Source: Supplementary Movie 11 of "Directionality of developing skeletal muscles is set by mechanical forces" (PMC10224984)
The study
The authors ask how muscle cells acquire their shape and orientation in developing embryos, and how this relates to nearby cartilage, using live imaging and perturbations in zebrafish, as well as mouse embryos and cultured cells.

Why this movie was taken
A two-photon laser was used to cut the interface between a jaw muscle (adductor mandibulae, am) and the palatoquadrate (pq) cartilage, to probe the mechanical state of the muscle. The living zebrafish embryo, about 54 h after fertilisation, was anaesthetised and held in agarose. It comes from a cross of Tg(unc503:gal4VP16) and Tg(col2:mCherry, UAS:GFP), with no other genetic perturbation or drug mentioned. Green is GFP in muscle cells; red is mCherry driven by the type II collagen promoter, marking cartilage. Single panel. The ablated region was probably about 14.5 by 2.5 µm (methods; the figure numbering there is outdated). Frame interval and total duration are not given. The scale bar is probably 20 µm, not confirmed for the movie file.

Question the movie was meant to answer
Does anything change in the muscle cells after the laser cut and, if so, where and how fast?

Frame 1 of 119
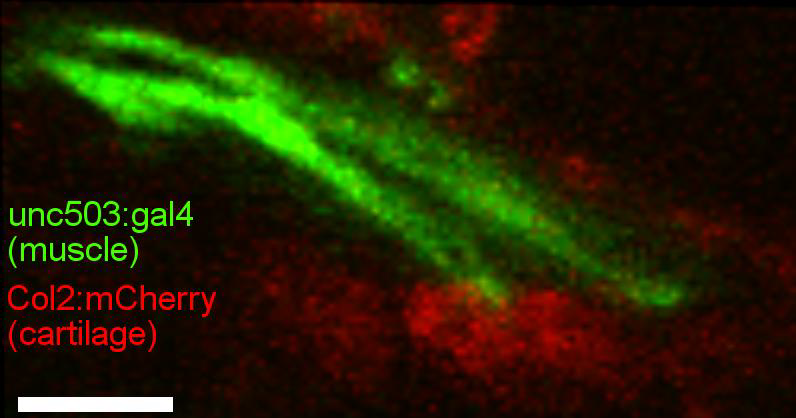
The adductor mandibulae, a jaw-closing muscle, is still assembling here as a bundle of elongated cells, some of which reach the palatoquadrate cartilage. This muscle first shows sarcomeric myosin at about 53 h in zebrafish [PMC2270811], so at about 54 h its contractile apparatus should be only just forming. Zebrafish muscle attachments need integrin binding to matrix [PMC4096842]; the tendon cells and matrix at this interface are unlabelled.

GFP fills the muscle cells, which run nearly parallel as slender, tapering strands, roughly 65–85 µm long if the bar is 20 µm. The brightest strand is thick in its middle and narrows to a tip that meets the col2:mCherry-positive cartilage; a neighbouring strand ends just beyond it. Brightness differences probably reflect uneven Gal4 expression or focal depth, and cell boundaries, and so the number of cells or any fusion, cannot be resolved.

The cut will test whether the attachment holds these cells under tension. A stretched cell freed at one end should recoil toward its other anchor, whereas an unloaded one should largely stay put. Anaesthesia should suppress nerve-driven twitching, so recoil would point to resting elastic or actomyosin tension. The bright strand is continuous up to the cartilage but bends by about 20° near its thick middle, so its shape alone does not show that it is pulled taut.

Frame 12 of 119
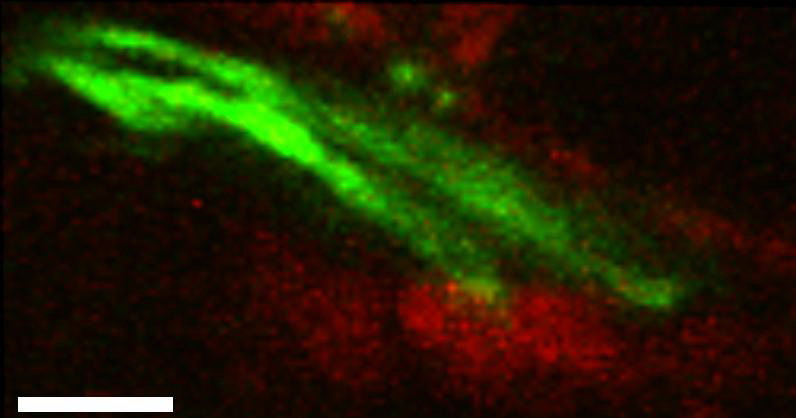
The muscle keeps its length and its contact with the palatoquadrate. The opening frames hold a single image, so frame 12 is the first new look at the tissue. The brightest strand still tapers to a tip overlapping the edge of the col2:mCherry-positive cartilage, its neighbour still ends just beyond, and neither strand has buckled, shortened or broken. Tips and cartilage differ in position by no more than about a micrometre, if the bar is 20 µm.

There is no sign yet that the attachment has been cut, so this is still the baseline, though it rests on just two distinct images. The lack of change suits an anaesthetised embryo, but a brief twitch between the two would be missed. It fits an intact muscle that is mechanically balanced, with any pull within the cells matched by resistance at their anchors. A static shape cannot distinguish balanced tension from no tension, so that question still depends on the cut.

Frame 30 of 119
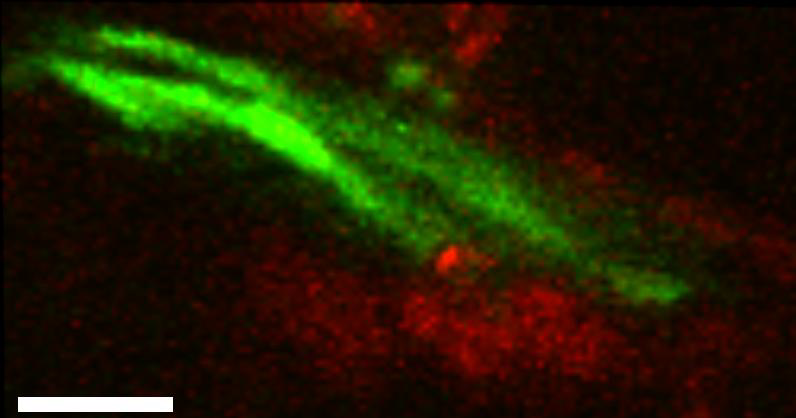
The muscle cell loses its cartilage attachment and its end draws back, as expected if the intact cell had been held under tension. The tip stayed on the palatoquadrate through frame 20, confirming the baseline reading. The cut is then marked over one held image, so frame 30 is the first view after it and the delay between the two is unknown. In that view the faint GFP-filled end already stops about 8–12 µm short of its earlier position, if the bar is 20 µm, back along the cell's own axis toward its far anchor; brighter cytoplasm has withdrawn farther.

Some of the lost tip was probably destroyed or bleached, but GFP is missing several micrometres beyond the narrow cut, so ablation alone is unlikely to explain it. The neighbouring strand, whose tip lies outside the cut, holds that tip within about half a micrometre, arguing against whole-tissue drift or a general twitch. A bright mCherry-channel spot beside the freed end may be torn cartilage or autofluorescent damage.

Stored elastic or actomyosin tension probably drove the recoil. In fly abdominal myotubes, severed ends recoil even before myofibrils assemble [PMC5399620]. Injury-triggered calcium release and contraction could contribute.

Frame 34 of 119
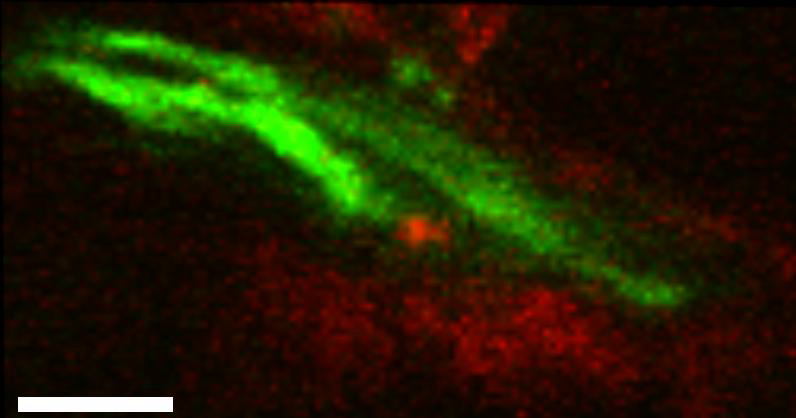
The freed muscle cell keeps shortening well after the cut, and its tapered end is rounding up into a blunt stump. The dim tip withdraws about another 6 µm, if the bar is 20 µm. GFP-rich cytoplasm, which had stopped farther back, now fills the end nearly up to the retreating tip, as expected if roughly the same volume is packed into a shorter cell. This refilling appears within one frame, but the retraction itself continues at about 1.1–1.3 µm per frame. The far end shifts by less than about 1 µm, although GFP there is already dimming, and the neighbouring strand still spans its full length, so the shortening remains confined to the cut cell.

The bright mCherry-channel spot travels about 5 µm with the stump, so it is probably torn or damaged material still attached to the cell, rather than a fixed burn in the cartilage. The palatoquadrate beneath the cut loses nearly a fifth of its mCherry signal, while cartilage farther along barely changes. Chondrocytes at the interface were therefore probably damaged too and are leaking reporter.

Such gradual shortening suggests viscoelastic relaxation, perhaps with actomyosin contraction, including an injury-induced one; GFP cannot separate these. The stump's retained GFP argues against massive leakage from the muscle cell, perhaps because the membrane has resealed.

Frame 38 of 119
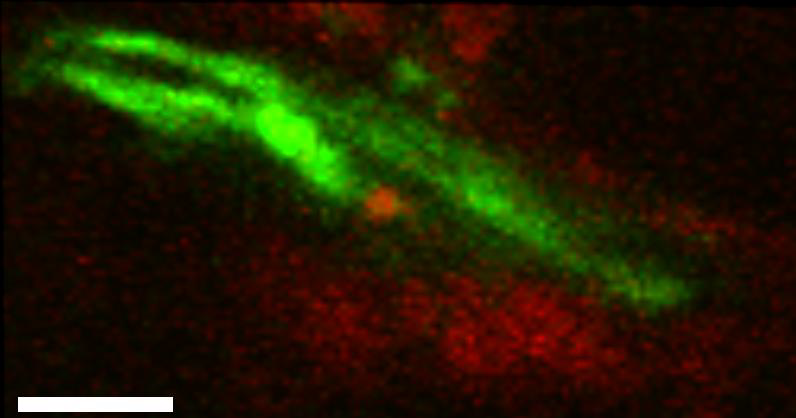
The cut cell is still shortening toward its far anchor, and it has not yet begun to slow. The attached bright spot marks its damaged end and travels about another 6 µm along the cell's axis, if the bar is 20 µm, averaging about 1.4 µm per frame, at least as fast as in the previous few frames. A passive spring pulling against simple drag should slow from the start, so this steady phase hints at a sustained pull, perhaps contraction, or at residual adhesions giving way one after another.

The GFP-rich end retreats about 4 µm, less than the spot, so the dim stretch between them partly closes, probably as the emptied tip is drawn in. By frame 36 the brightest cytoplasm has drawn together along the cell's thick middle, and by frame 38 a swelling stands out there, with a dimmer neck toward the far anchor. GFP in the far half falls while the neighbouring strand's does not, which fits cytoplasm pooling in the swelling rather than bleaching, though a focus shift could contribute. The neighbouring strand stays extended, so the shortening remains local.

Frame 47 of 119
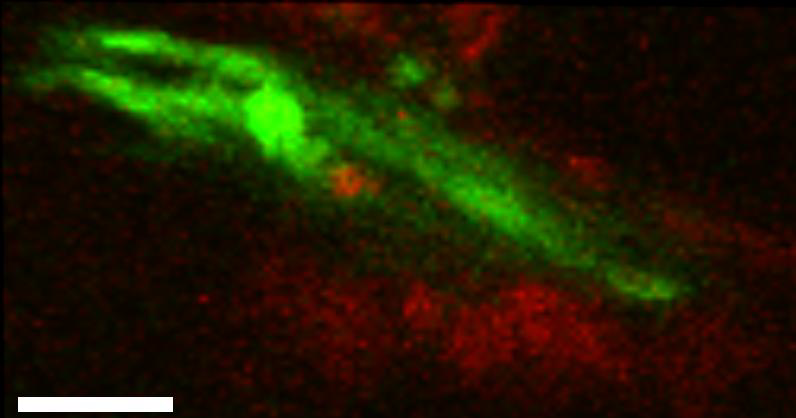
The cut cell is still retracting but has now slowed, and its cytoplasm is gathering into a compact, rounded mass. The damaged end, marked by the attached spot, moves about another 5 µm toward the far anchor, if the bar is 20 µm, at about 0.8 µm per frame early on and 0.5 later. This slowing fits a relaxing viscoelastic cell, with fading contraction still possible.

The swelling changes from an elongated body to a nearly globular one. It moves about half as far as the spot, so the cell shortens on both sides of it. At the far side, the GFP-rich edge draws in by about 2–3 µm toward the cell's middle, and dimmer GFP-positive material beyond it shifts the same way. In fly myotubes, severing a tense cell lets its intact ends move outward, whereas lesion-triggered contraction brings both ends together [PMC5399620]. Inward movement here therefore hints that contraction contributes, although cytoplasm draining from the far end could shift the edge without moving its anchor.

The segment leading to the damaged end becomes short and dimmer, as if its contents were moving into the swelling. Without tension stretching the cell, cortical and membrane tension probably favour this rounder shape. The neighbouring strand remains long, consistent with its own anchors still holding.

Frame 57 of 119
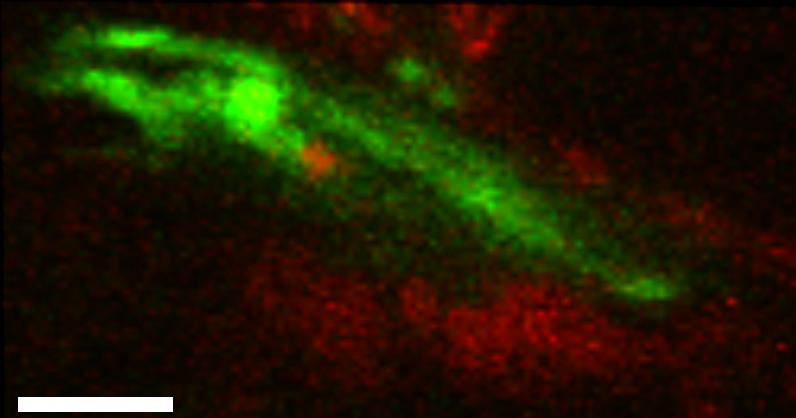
The cut cell is still creeping toward its far anchor, while its body becomes nearly spherical. The spot marking its damaged end moves about another 5 µm, if the bar is 20 µm, at roughly 0.5 µm per frame, easing only slightly. This long, slow tail suits viscous relaxation against drag from surrounding tissue, although weak sustained contraction would look similar.

The swelling now moves about 3.5 µm, so most of the shortening falls between it and the far anchor. A dim GFP-positive lobe there, on the side facing the cartilage, was already present before the cut and now stands out as the material around it thins. It may belong to another cell, so it is not clear evidence of slack; overlapping cells hide whose membrane it is.

The swelling becomes rounder without enlarging, so pooling has probably largely finished. GFP also enters nuclei, so the globe may include the nucleus. A narrow GFP-filled stalk still links it to the damaged end, arguing against fragmentation. The neighbour's tip stays put to within about half a micrometre, so its attachment still holds.

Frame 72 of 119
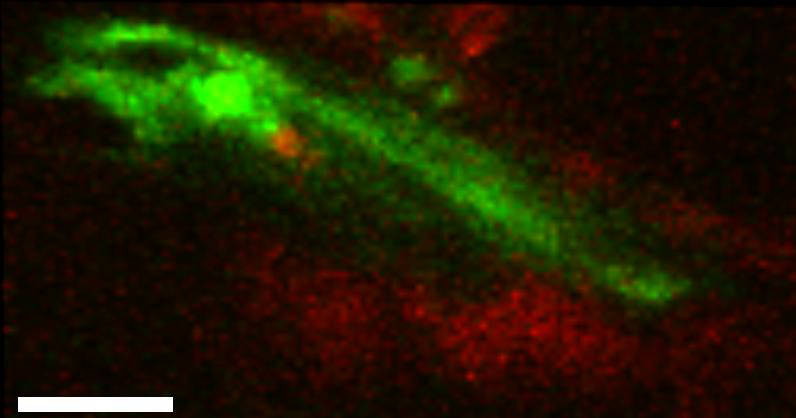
The cut cell is still being drawn toward its far anchor, but its recoil is running down. The spot marking its damaged end advances about another 5 µm, if the bar is 20 µm, slowing from roughly 0.4 to 0.2 µm per frame. This slow decline is what stored tension dissipating against viscous drag would give, though a weak, fading contraction would still fit.

The swelling moves about 4 µm, almost as far as the spot, so the cell body and damaged end now travel nearly as a unit and most shortening lies on the far-anchor side. The swelling does not enlarge, supporting the view that pooling has largely finished. It passes from round to somewhat longer than wide, and its new long axis points more along the segment toward the far anchor than along the original line to the cartilage. The body may be reshaped by pull or confinement on that side, perhaps where neighbours press on it. The stalk thins yet still connects to the damaged end.

The neighbouring strand keeps its length and its distal tip holds, so even late retraction remains local.

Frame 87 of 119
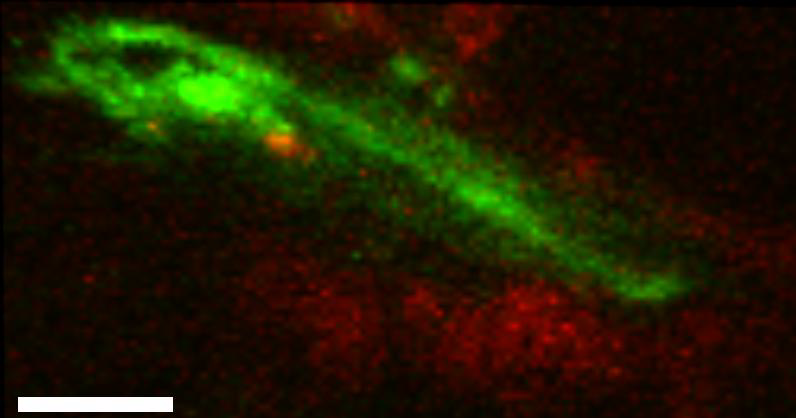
The damaged end of the cut cell stops retracting early in this interval, so the recoil has reached, or nearly reached, a new balance. The attached spot shifts by only about half a micrometre after frame 72, if the bar is 20 µm, and is at rest by about frame 77. The remaining pull is probably now matched by compression of the shortened cell, residual adhesions or crowding by neighbours. Alternatively, the damaged end has snagged while some tension persists.

The GFP-rich swelling still creeps about 1.5–2 µm toward the far anchor, so it no longer travels with the damaged end. It also lengthens into a smooth oval, nearly twice as long as wide, without enlarging. GFP still links it to the damaged end.

Near the far anchor, a curved GFP-positive band becomes clear, arching from the neighbouring strand's far end to the cut cell's strand. It could be slack or displaced muscle folding over as the cell body pushes in, or a cell brought into view by a focus change.

The cut cell shows no re-extension toward the cartilage. The neighbouring strand's distal tip stays within about 1 µm of its pre-cut place, so its load-bearing attachments appear intact.

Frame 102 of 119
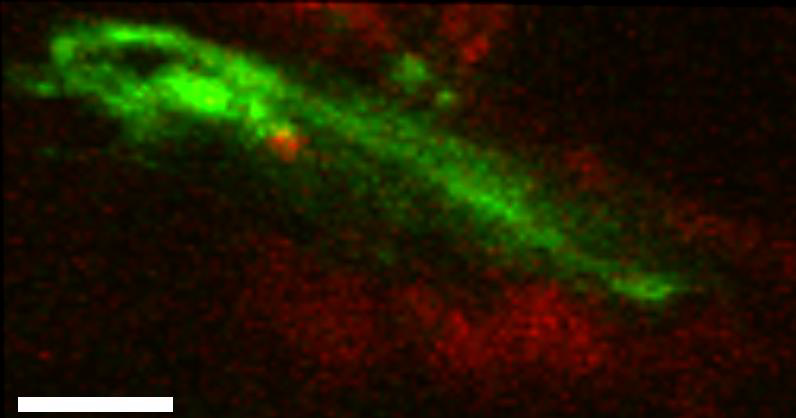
The cut cell has settled into its shortened length, with no further net retraction of its damaged end and no re-extension toward the palatoquadrate. The spot on that end stays within about half a micrometre, if the bar is 20 µm. The GFP-rich swelling still creeps about 1 µm toward the far anchor, more slowly than before, and lengthens slightly into an oval about twice as long as wide. Its brightest part shrinks a little, perhaps as cytoplasm spreads along the cell or GFP bleaches. The rounded body is therefore relaxing into an elongated one rather than staying spherical.

With the damaged end at rest and the body almost so, a force balance is likely, although a snagged tip with slight shortening behind it is not excluded. Stalled contraction against a resisting load would look the same. Retained GFP suggests the cell has not lysed.

The neighbouring strand still spans its full length to a fixed distal tip; brightness changes along it fluctuate without a trend. The long shape therefore persists where attachment persists, consistent with anchorage maintaining it.

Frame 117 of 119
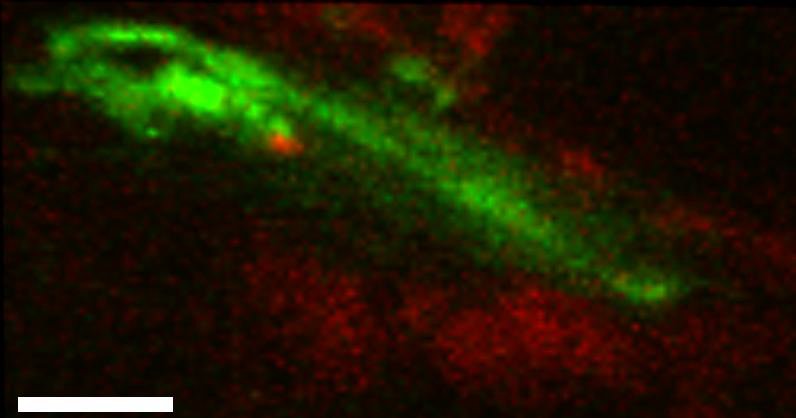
The cut cell stays at rest in its shortened form, neither retracting further nor re-extending toward the palatoquadrate. The spot on its damaged end stays within about half a micrometre, if the bar is 20 µm, so its plateau, reached by about frame 77, has now lasted some 40 frames. The GFP-rich swelling creeps less than 1 µm and keeps its oval shape. Such a stable endpoint fits a cell whose stored tension has been spent, although a maintained contracture would also hold it short. The cell keeps its GFP and shows no visible fragmentation, but this does not establish that it is healthy.

The neighbouring strand keeps its length and distal tip. It looks slightly broader and more diffuse, but this flickers from frame to frame and probably reflects focus.

Overall, after an unfilmed gap at the cut, the response ran fast and steadily for several frames, then slowed progressively and stayed mainly within the cut cell. That supports resting tension borne by the cartilage attachment, though the inward shift of the cell's far end, in one cut without an off-target control, leaves injury-induced contraction possible.

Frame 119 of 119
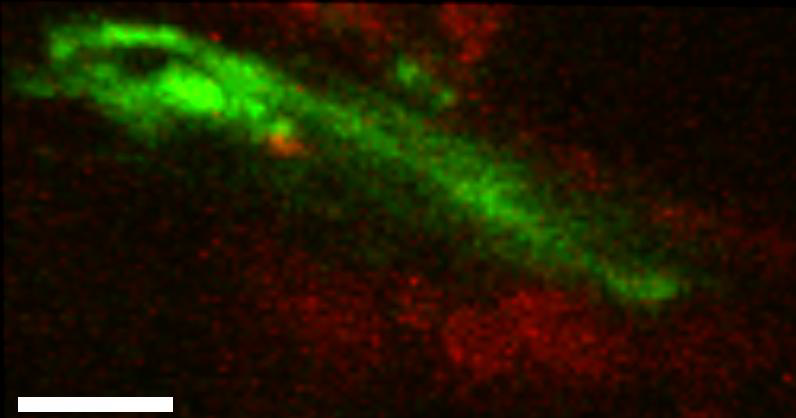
The muscle does not visibly change over these last frames, so the cut cell ends the movie in its shortened resting state. The spot on its damaged end and the GFP-rich swelling stay in place to within about half a micrometre, if the bar is 20 µm. The neighbouring strand still reaches the same distal tip, and the patchy GFP along it varies only as much as image noise and slight focus shifts would allow.

The cell puts out no visible GFP-filled process toward the palatoquadrate, so it shows no sign of regrowing or reattaching within the recording. Any repair would probably need new protrusions and adhesions, and may take longer than was filmed. Because the frame interval is unknown, the recoil cannot be given a true speed or relaxation time, and its course alone cannot separate passive elastic release from active contraction.

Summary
A developing jaw muscle cell is anchored at both ends, and its long shape probably reflects a balance between its own pull and the resistance of those anchors. Up to frame 20 the cell stays slender, its tapered tip on the palatoquadrate. The cut is marked over one held image (frames 20–29). At frame 30, the first view after it, the cell has lost that attachment and its GFP-filled end has drawn back about 8–12 µm, if the bar is 20 µm. Retraction runs at a steady 1.1–1.4 µm per frame to frame 38, then slows to about 0.5 by frames 41–57 and 0.2 by frame 72. Meanwhile the thick middle rounds into a GFP-rich body, nearly spherical by frame 57, which later lengthens into an oval.

The damaged end stops by about frame 77, leaving the cell about half its original length, and it neither re-extends nor reattaches through frame 119. The neighbouring strand keeps its length and distal tip throughout. The late decay suits release of stored tension against viscous drag, though the steady early phase and an inward shift of the far end suggest that contraction may contribute.

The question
Yes: the cut muscle cell retracts along its own axis, away from the cartilage, and rounds up, while the neighbouring strand stays extended. The movie answers whether and where clearly (compare frames 20, 34, 57 and 119). It answers how fast only partly: some retraction is already complete at frame 30, the rest is steady to frame 38, decelerates and plateaus by about frame 77. The unfilmed gap at the cut and unknown frame interval prevent a true speed.

The recoil supports resting tension borne by the attachment. It does not prove it, because the movie shows one cut, without an off-target control, and GFP cannot distinguish elastic release from wound-triggered contraction.

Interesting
First, the cell's far end does not relax outward. Its GFP-rich edge draws in by a few micrometres over about frames 34–50, while GFP there dims and the swelling forms. In fly myotubes, severing a tense cell lets its intact ends move outward, whereas lesion-triggered calcium release and contraction, at a slightly later stage, bring both ends together [PMC5399620]. The zebrafish muscle first shows sarcomeric myosin at about 53 h [PMC2270811], so either behaviour is plausible. The GFP shift is fairly certain, its cause is not: draining cytoplasm or focus could mimic it. Membrane and calcium reporters with myosin inhibition could separate these.

Second, a bright mCherry-channel spot travels with the damaged end from frame 30, while the cartilage beneath the cut loses nearly a fifth of its mCherry by frame 34. The spot could be cartilage or matrix torn away with a strong adhesion, or autofluorescent laser debris. That it moves with the cell is fairly certain; its identity is not. Cutting embryos without mCherry, spectral imaging and staining for matrix and integrin would help.

Third, the neighbouring strand's distal tip shifts by no more than about 1 µm although the cut cell shortens by half beside it. Muscle cells at this stage may be largely independent mechanically, each relying on its own anchors. Confidence is moderate: boundaries are unresolved, and a curved GFP-positive band that appears between the two strands near the far anchor (frames 72–87) could mean some coupling there. Cutting individual membrane-labelled cells at successive ages could test this.

